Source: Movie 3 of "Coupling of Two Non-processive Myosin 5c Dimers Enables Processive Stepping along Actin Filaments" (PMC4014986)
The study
The authors measure the ATPase kinetics of purified human myosin 5c fragments (made in Sf9 insect cells) and use single-molecule imaging to test how single double-headed dimers (Myo5c-HMM), and pairs of dimers joined by a short double-stranded DNA, behave on actin filaments. Three motor-to-motor distances were made: 6.8, 18 and 36 nm.

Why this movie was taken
It belongs to the in vitro motility assays of the coupled dimers, and the text matches it to the 18-nm scaffold (Myo5c-HMM-dDNA18) at 1 mM ATP. There are no cells. It is imaged by TIRF microscopy, so mainly fluorophores close to the glass surface are seen. Red is Cy3 on one end of the DNA scaffold; a red spot represents a myosin-DNA complex. In the assay actin filaments carry Alexa Fluor 488-phalloidin, but no separate actin colour is evident in the two frames seen. Single small field, 300 frames, no label, clock or scale bar; frame interval and pixel size are not known.

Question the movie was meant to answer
What do complexes of two myosin 5c dimers spaced 18 nm apart do on actin at 1 mM ATP: do spots appear, stay, change position or disappear, and how?

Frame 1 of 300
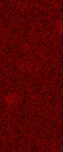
Each complex in this assay carries two myosin 5c dimers, each dimer with two heads on long lever arms, held 18 nm apart by double-stranded DNA with Cy3 at one end. Each head hydrolyses ATP, binds actin, swings its lever as phosphate and then ADP leave, and lets go when a new ATP binds; at 1 mM ATP that last step should be fast. A dimer walks only if one head holds on while its partner finds the next site. In other work, phosphate release limited the myosin 5c cycle, so heads spent little of it strongly bound and a single dimer did not walk reliably (PMC11008601). Linking two dimers could let one anchor the complex while the other rebinds, much as several motors might share a secretory granule in a cell. The experiment asks whether this coupling sustains travel along actin.

At the start, one complex is probably already held near the glass: a Cy3 patch close to one side of the field stands well above the noise and is about as wide as a single spot should be. A second patch nearer the middle is too weak to call. Elsewhere Cy3 gives an even, noisy haze, probably including complexes diffusing in solution, which blur within an exposure. The actin tracks are not visible, so a filament's position would have to be inferred from the spots' paths, and one frame cannot show motion or tell actin binding from sticking to the glass.

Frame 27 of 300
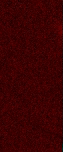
A coupled-dimer complex now appears to travel along actin. From frames 7 to 13 a Cy3 spot in the middle of the field shifts little by little in one direction, by about 1.2 spot widths in all, with a pause at frames 10 and 11, and then fades. Meanwhile another complex, to one side, stays at its place through frame 19, so the field itself is not drifting. The simplest cause is stepping along an unseen filament, one dimer probably anchoring while the other releases on ATP and rebinds ahead. I call this direction forward; because a myosin 5 lever swings toward the barbed end of actin (PMC4377546), it probably marks that end.

Other Cy3 spots lie along the same narrow line, which probably shows where the filament runs. One stays near its forward end at frames 4–8. Others stand behind the traveller's path at frames 15–19, 18, 20–25 and 26. These successive landings lie ever farther backward, the opposite of the travel, so they are separate complexes. The frame 20–25 spot itself creeps forward by about half a width, with one stray position, which is weaker evidence for stepping. By frame 27 no spot remains on the line, through release, lifting away from the glass or Cy3 bleaching.

The signal at the field's edge persists. Complexes held there and at the side do not advance and may be stuck to the glass. The overall haze flickers across the field, so it does not measure how many complexes are bound.

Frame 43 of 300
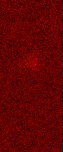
Over this interval the coupled dimers make brief visits near the surface with no sustained run. On the line that probably marks the filament, Cy3 spots stand for about one frame each at frames 28, 34 and 41, and a brighter, broader one arrives at frame 43. Away from the line, a compact patch lies near the field's edge at frames 33–36, close to the site occupied earlier. Another stays in the lower half for two frames, 38 and 39, before a second appears well to its side at frame 40. A weak patch beside the line near the middle keeps one place in several frames from 37 to 42, so it may be a complex stuck to the glass.

The patches at 38–39 and 40 could be one complex shifting sideways, but a faint remnant stays at the old place at frame 40 and the frame 43 patch doesn't extend that path. Separate complexes arriving in turn fit better. A dimer may catch actin and let go when ATP binds before its partner has anchored. Such failures do not argue against the earlier forward travel, because most encounters of a motor that is seldom strongly bound should end early.

The signal at the edge is lost by frame 38, through detachment, bleaching or leaving the field.

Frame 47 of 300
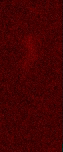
A coupled-dimer complex stays near the surface and then probably starts to travel. The Cy3 patch that arrived at frame 43 persists in every frame to 47. Its centre holds the same place at frames 43–45 and then moves forward along the line, by more than half a spot width at frame 46 and by about 1.8 widths at frame 47. This is the direction in which the earlier complex moved, which favours one dimer keeping hold of actin while the other releases on ATP and rebinds farther on, over a random wobble. The pause before movement may be a time when one dimer was attached and the second had not yet caught the filament, but that is a guess.

The signal stretches into a faint streak by frame 47, with some left near the starting place. Part of that tail lies to one side of the line, where a weak patch already stood in frames 37–42, so it probably belongs to a different, stationary complex. The broad signal at frames 43–45 could also hold two complexes close together, so the size of the jump at frame 47 is uncertain. The whole field is dimmer at frame 47, so the fainter patch does not show detachment. A weak second patch behind it on the line at frame 45 lasts only that frame, probably a passing complex.

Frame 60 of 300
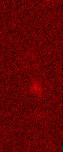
The coupled-dimer complex keeps moving forward until it is lost, which makes this the clearest run so far. The Cy3 signal is broad and its centre falls back at frame 48, perhaps because two complexes overlap. From frames 49 to 53 it is more nearly one spot, compact at 51 and 52, and its centre advances in every frame. Since frame 45 it has gone about 2.3 spot widths forward, roughly a quarter of a width per frame. Steady movement along the same line and in the same direction as the first traveller is best explained by stepping on actin, one dimer holding while the other rebinds ahead. The brightening at frame 51 could mean the complex was then closest to the glass.

By frame 53 only a faint spot remains and by 54 none does, close to where the first run also faded. The complex probably let go after ATP released its heads, rose out of the illuminated layer, or lost its Cy3 to bleaching.

A separate complex appears far behind at frame 57. It persists to frame 60, becoming compact and bright while its centre moves forward by less than a spot width but also sideways onto the line. It may be settling onto actin as more heads bind; its path is too crooked to call a run. Another spot farther behind at frame 59 is a one-frame visit.

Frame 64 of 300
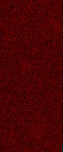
The coupled dimers again fail to hold on. The complex that was compact and bright at frame 60 loses most of its Cy3 signal within one frame, leaves only a faint trace near the same place at frames 61 and 62, and is gone by 63.

Release probably follows when ATP binds the attached heads before any partner has caught actin, so the 18-nm link gives no anchor at that moment. Bleaching of Cy3 would look similar, and the trace could be a complex swinging away from the glass or another passing by. The trace slips backward by about half a spot width, opposite to the earlier travel, so it is no sign of stepping; a complex coming loose fits better. A faint second patch farther forward on the line at frames 61 and 62 is too weak to follow.

At frame 63 a Cy3 patch appears at the field's edge and is almost lost by 64. It lies where a complex lingered early in the film, so this place probably attracts complexes, perhaps on another filament or by sticking to the glass. No path joins it to the lost complex. Because it shows despite the dimmer haze, a complex as bright as that at frame 60 would probably still be visible.

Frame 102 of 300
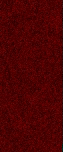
After a quiet spell, another coupled-dimer complex travels forward along the filament's line. A Cy3 spot appears in the middle of the field by frame 87 and advances in every frame to 91, by about 1.8 spot widths in all. That is nearly half a width per frame, the fastest clear run so far. It moves the same way as the earlier travellers and fades in the same short stretch where they were lost. Repeated travel in one direction on one line is hard to explain by diffusion or chance landings. One dimer probably anchors while the other releases on ATP and rebinds ahead.

At frames 70, 77 and 83 no complex stands out, and the visits at 66 and 76 last a single frame. Most encounters probably end while the heads are in weakly binding ATP or ADP-phosphate states. The brighter haze at frame 77 is field-wide, so it does not show more binding.

At frame 96 a two-lobed signal has one lobe on the line and one beside it. From 97 to 100 a compact spot stays between these places, off the line, without advancing, and is lost by 101. It may be a complex stuck to the glass or held on another, unseen filament; either way it shows that the field is not moving when complexes on the line do.

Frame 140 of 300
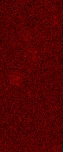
Coupled dimers mostly make short contacts again, until a weak complex on the filament's line probably begins to move forward. A faint Cy3 patch stands in the middle of the field at frame 136 and lies farther forward at 137, 139 and 140, about one spot width in all. The signal is close to the noise and missing at 138, so this could be one dimer anchoring while the other rebinds ahead, or separate faint landings; whether it goes on should decide.

Earlier visits on the line, at frames 106–107, 115, 126–127 and 131, last one or two frames and are too far apart to join into a path. At frames 117 and 118 a complex is again at the field's edge, at or near the site used before. Release by ATP before a second dimer anchored is the probable reason that these contacts are short.

The clearest patch at frame 140 lies off the line and was not there at 139, so it has just arrived. With the weak complex on the line and another faint patch near the edge, several complexes are near the surface at once. The clear patch is broad, which suggests a loosely held complex; staying at one place next would suggest sticking or binding rather than drift.

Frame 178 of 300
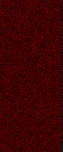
The weak complex on the filament's line goes on moving forward, which makes the faint start before frame 140 part of a run. Its Cy3 spot advances from frames 140 to 144 by about 1.4 spot widths, brightest at 143, and is gone by 145, near where earlier travellers also faded. At the same time the patch to one side stays at its place from frame 140 to 142 and then disappears. Two complexes thus behave differently in the same frames: the one on the line probably steps, one dimer anchoring while the other rebinds, while the other is held without advancing, perhaps stuck to the glass or lacking a usable track.

Short contacts follow. Spots on the line at frames 151, 154 and 159 last about one frame each, and one in the lower half at frames 169 and 170 keeps its place before release or bleaching. A faint spot near the filament's forward end shifts forward by about half a width over frames 166–168; it is too short to count as a run, but it shows that complexes can reach that far along the line. A patch at the edge site at frame 175 lasts one frame.

The haze is weaker at frames 172 and 178, but it fluctuates from frame to frame, so it shows neither bleaching nor loss of complexes.

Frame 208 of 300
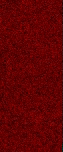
The coupled dimers still make only isolated contacts, with no sign of a run in this interval. Faint Cy3 patches lie on the filament's line at frames 182–184, one near its forward end and an even weaker one near the middle, and both are gone by 188. A clearer spot stands far back on the line at frames 194 and 195, and another in the lower half at frame 207; each is lost by the next frame. A patch in a corner at the forward end shows at frames 203 and 204. All these complexes probably released on ATP before a second dimer could anchor, or drifted by, since none lasts long enough to show a direction.

The haze recovers and by frame 208 is much brighter across the whole field. Bleached Cy3 would not recover, so illumination, focus or display scaling is a likelier cause of these swings. A vague brightening in the lower half at 208 lies close to the frame 207 spot and could be its remnant, but it barely exceeds the haze and cannot be called binding.

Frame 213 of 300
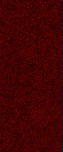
No coupled dimer is clearly held at the surface during this interval. Frames 208 to 213 are consecutive, so the absence is not just a matter of sparse sampling, although contacts much shorter than one exposure could still be lost in the noise. Unbound complexes are probably diffusing in solution, their heads mostly in weakly binding ATP or ADP-phosphate states, and none stays on actin long enough to build up a spot.

The nearest thing to a visit is a faint, diffuse Cy3 brightening in a corner at frame 210, gone by 211, which could be a complex drifting past. A vague patch in the lower half at frame 213 lies close to the one doubted at 208, but it barely exceeds the noise and is not clearly followed between them, so it does not establish a stationary complex.

The haze falls across the whole field in one frame after 208, too abruptly for gradual bleaching or depletion, supporting an imaging cause.

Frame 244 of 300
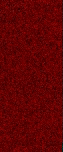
Coupled dimers make two clear contacts on the filament's line, and the second may be a short run. At frames 224–226 a Cy3 spot stands near the filament's forward part, brightest at 225, and keeps nearly the same place. It was probably held by at least one head strongly bound to actin until ATP freed it and the second dimer, 18 nm away, failed to keep the complex anchored.

At frames 237–239 another spot appears in the middle of the field and moves forward by nearly one spot width, becoming compact at 239. This is the direction of the earlier runs, and it ends in the stretch where they faded, so stepping is likely. With three frames, and a weak, broad signal at the start, two separate landings remain possible. The complex is scarcely visible at 240 and gone by 241. Release, lifting away from the glass or bleaching would look the same.

The rest of the interval holds only a faint one-frame patch at 230, and the vague lower-half patch of frame 213 has no clear continuation at 218. Frame 242 is blank, an imaging gap that says nothing about binding, and the much brighter haze at 244 is field-wide.

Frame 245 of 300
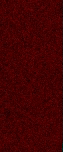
No coupled dimer is distinguishably held at the surface across this single-frame step, so the system has not visibly changed. The haze falls over the whole field at once, with no matching loss at any one place, which again points to an imaging cause and not to many complexes releasing together.

With the haze reduced, no compact Cy3 spot emerges on the filament's line, either where the frame 239 complex was last seen or farther forward. This agrees with that complex having already left by frame 241, most likely as ATP freed its bound heads before another could anchor, or by bleaching. A very faint complex could still be lost in the noise.

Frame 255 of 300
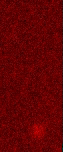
Coupled dimers are again reaching the filament's line. From frames 249 to 251 a Cy3 spot near the middle of the field moves forward by about 0.6 of a spot width and is gone by 252. The shift has the direction and pace of the earlier runs, so a few steps are likely, with one dimer holding while the other rebinds, though three frames are too few to be sure. A second complex stays near the forward end at frames 250 and 251, bright and then faint, and is also lost by 252, probably released as ATP bound before another dimer could anchor.

At frame 254 a complex lands far back on the line, where nothing was distinguishable at 253, and at 255 it is much brighter and rounded at almost the same place. It probably has at least one head strongly bound, and the brightening may come from the Cy3 end settling closer to the glass. No intermediate positions connect it to the other spots, which lay far forward, so this is a fresh landing. Whether it steps can only be judged from what follows.

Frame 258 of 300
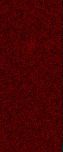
The coupled dimers do not keep a firm hold: the complex bright at frame 255 is almost lost from its site by the next frame, where only a faint trace remains. At frame 256 a second, clearer spot stands about two spot widths farther forward on the filament's line. A vague brightening at 257 lies about as far forward again, and a faint patch at 258 is much farther on.

This order has the forward direction of the earlier runs, but moving two widths per frame would be at least four times faster than they were. The trace left behind at 256 also suggests that two complexes are present. Separate landings on one filament fit best. One complex releasing on ATP, diffusing and catching actin again farther along is also possible, but ordinary stepping is unlikely. The field-wide flicker makes the fading itself unreliable evidence of detachment.

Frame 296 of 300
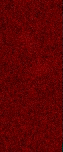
Two coupled-dimer complexes travel forward along the filament's line in this interval. From frames 269 to 272 a Cy3 spot, compact and bright by 271, advances in every frame by about 0.8 of a spot width and is gone by 273. From frames 290 to 293 another advances in every frame by about 0.6 of a width while a separate spot stands ahead of it for one frame, 291. Both move the same way as the earlier travellers and at a similar or slower pace. One dimer probably anchors while the other releases on ATP and rebinds ahead, until all the heads happen to be free; lifting from the glass or bleaching would also end the signal.

Both runs lie in the middle stretch where most earlier ones were seen, and the second fades close to where those faded. The filament may lie closest to the glass here, or the track may change just beyond.

Other contacts are brief: a clear spot at 259 lasts one frame, with a fainter one farther forward, and a patch near the forward end is seen at 282–283. From 294 to 296 two faint patches persist on or near the line, one where the last run took place and one behind it. They barely exceed the haze at 296 and do not clearly advance.

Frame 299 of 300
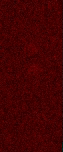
A coupled-dimer complex now seems to stay at one site instead of travelling. A Cy3 patch, diffuse at frame 297, becomes compact and bright at 298 and weakens at 299, with only sideways shifts that do not add up in one direction; along the filament's line its centre hardly moves. The broad brightening at 296 overlaps this site, so it was probably the same complex. At least one head may hold actin while the linked dimers swing on their flexible tether, coming closest to the glass at 298; repeated brief rebinding, or separate arrivals at one site, would look similar. Because the whole field also dims at 299, the fading does not establish release.

The earlier travellers advanced in most frames once they were moving, so this stay is a real difference in behaviour. Perhaps only one of the two dimers is engaged, or the second cannot reach a well-placed site on the filament; the movie cannot tell. A second, weak patch farther forward at 299 has only doubtful traces before it, so it may be another complex, but its movement cannot be judged.

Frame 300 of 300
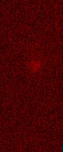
A coupled-dimer complex is still held near the site occupied since about frame 297, so the movie ends during a stay and its full length is unknown. The Cy3 patch that weakened at frame 299 is bright again at 300 without a matching rise in the surrounding haze. The dip was therefore probably not a lasting release: one dimer may have kept hold of actin while the tethered Cy3 end swung away from the glass and back. Quick rebinding, or a new complex landing at the same spot, could look the same.

The patch's centre shifts forward by about a third of its width. That matches one frame's advance in the earlier runs, so it could be the start of travel, but the patch also wandered sideways while staying put and a single shift cannot show a step. The weak second patch of frame 299 is no longer distinct, which fits a passing or loosely held complex.

The 18-nm pair thus does two things here: it can linger at one place, and in earlier frames it advanced along one line in one direction, as stepping on an actin filament would produce.

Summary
Each complex carries two myosin 5c dimers, 18 nm apart on DNA. A head that has bound actin strongly swings its lever as it releases phosphate and ADP, then lets go when ATP binds. The complex stays on only if another head, in either dimer, has caught actin by then.

Here most Cy3 spots fall on one narrow line along the field, probably an unseen actin filament. Many complexes visit it for one or two frames. Others move along it, always in the same direction: clearly at frames 7–13, 45–53, 87–91, 136–144, 269–272 and 290–293, and less surely at 20–25, 237–239 and 249–251. The clear runs cover about 0.6 to 2.3 spot widths, mostly at a fifth to a half of a width per frame. Some complexes stay put instead, such as one from about frame 297 to the end. Spots away from the line also keep their places (frames 1–19, 97–100 and 140–142), so field drift does not explain the runs. Release by ATP is the likely end of most contacts, but bleaching or lifting from the glass would look similar. The haze fluctuates across the whole field, so it does not measure binding.

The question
Largely answered. Complexes appear, mostly disappear within a few frames, sometimes stay, and repeatedly change position in order. Consecutive spots on the line shift forward about twice as often as backward; away from the line neither direction wins, and shuffling the order of frames removes the bias. Directed stepping is the best explanation, and it agrees with other work in which linked myosin 5c dimers move processively although the motor spends little of its cycle strongly bound (PMC11008601). The runs are short, some signals are close to the noise, and a spot could hold more than one complex. Without visible actin, a frame interval or a pixel size, this movie cannot give speed or run length in real units, and without single dimers and the 6.8- and 36-nm scaffolds identified beside it, it cannot show that 18 nm matters.

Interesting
1. Most runs fade in the same short stretch of the line, within about half a spot width of each other, although other complexes land farther forward. The filament may rise from the glass there, or be crossed or broken. Confidence is moderate for the pattern and low for the cause; imaging actin in the same field, and changing the depth of illumination, would test this.

2. Some complexes on the line stay while others travel, and travellers also pause (frames 10–11 and 43–45). Perhaps only one dimer is engaged during a pause. Confidence is low; labelling each dimer differently and imaging faster would show whether both must hold for travel.

3. Spots at frames 255 to 257 lie in forward order, but two spot widths apart per frame, at least four times faster than the clear runs. They are probably separate landings, or a complex that releases and catches actin again farther along. Confidence is low; tracking many complexes at different salt and ATP concentrations, with a known frame interval, would distinguish hopping from steps.

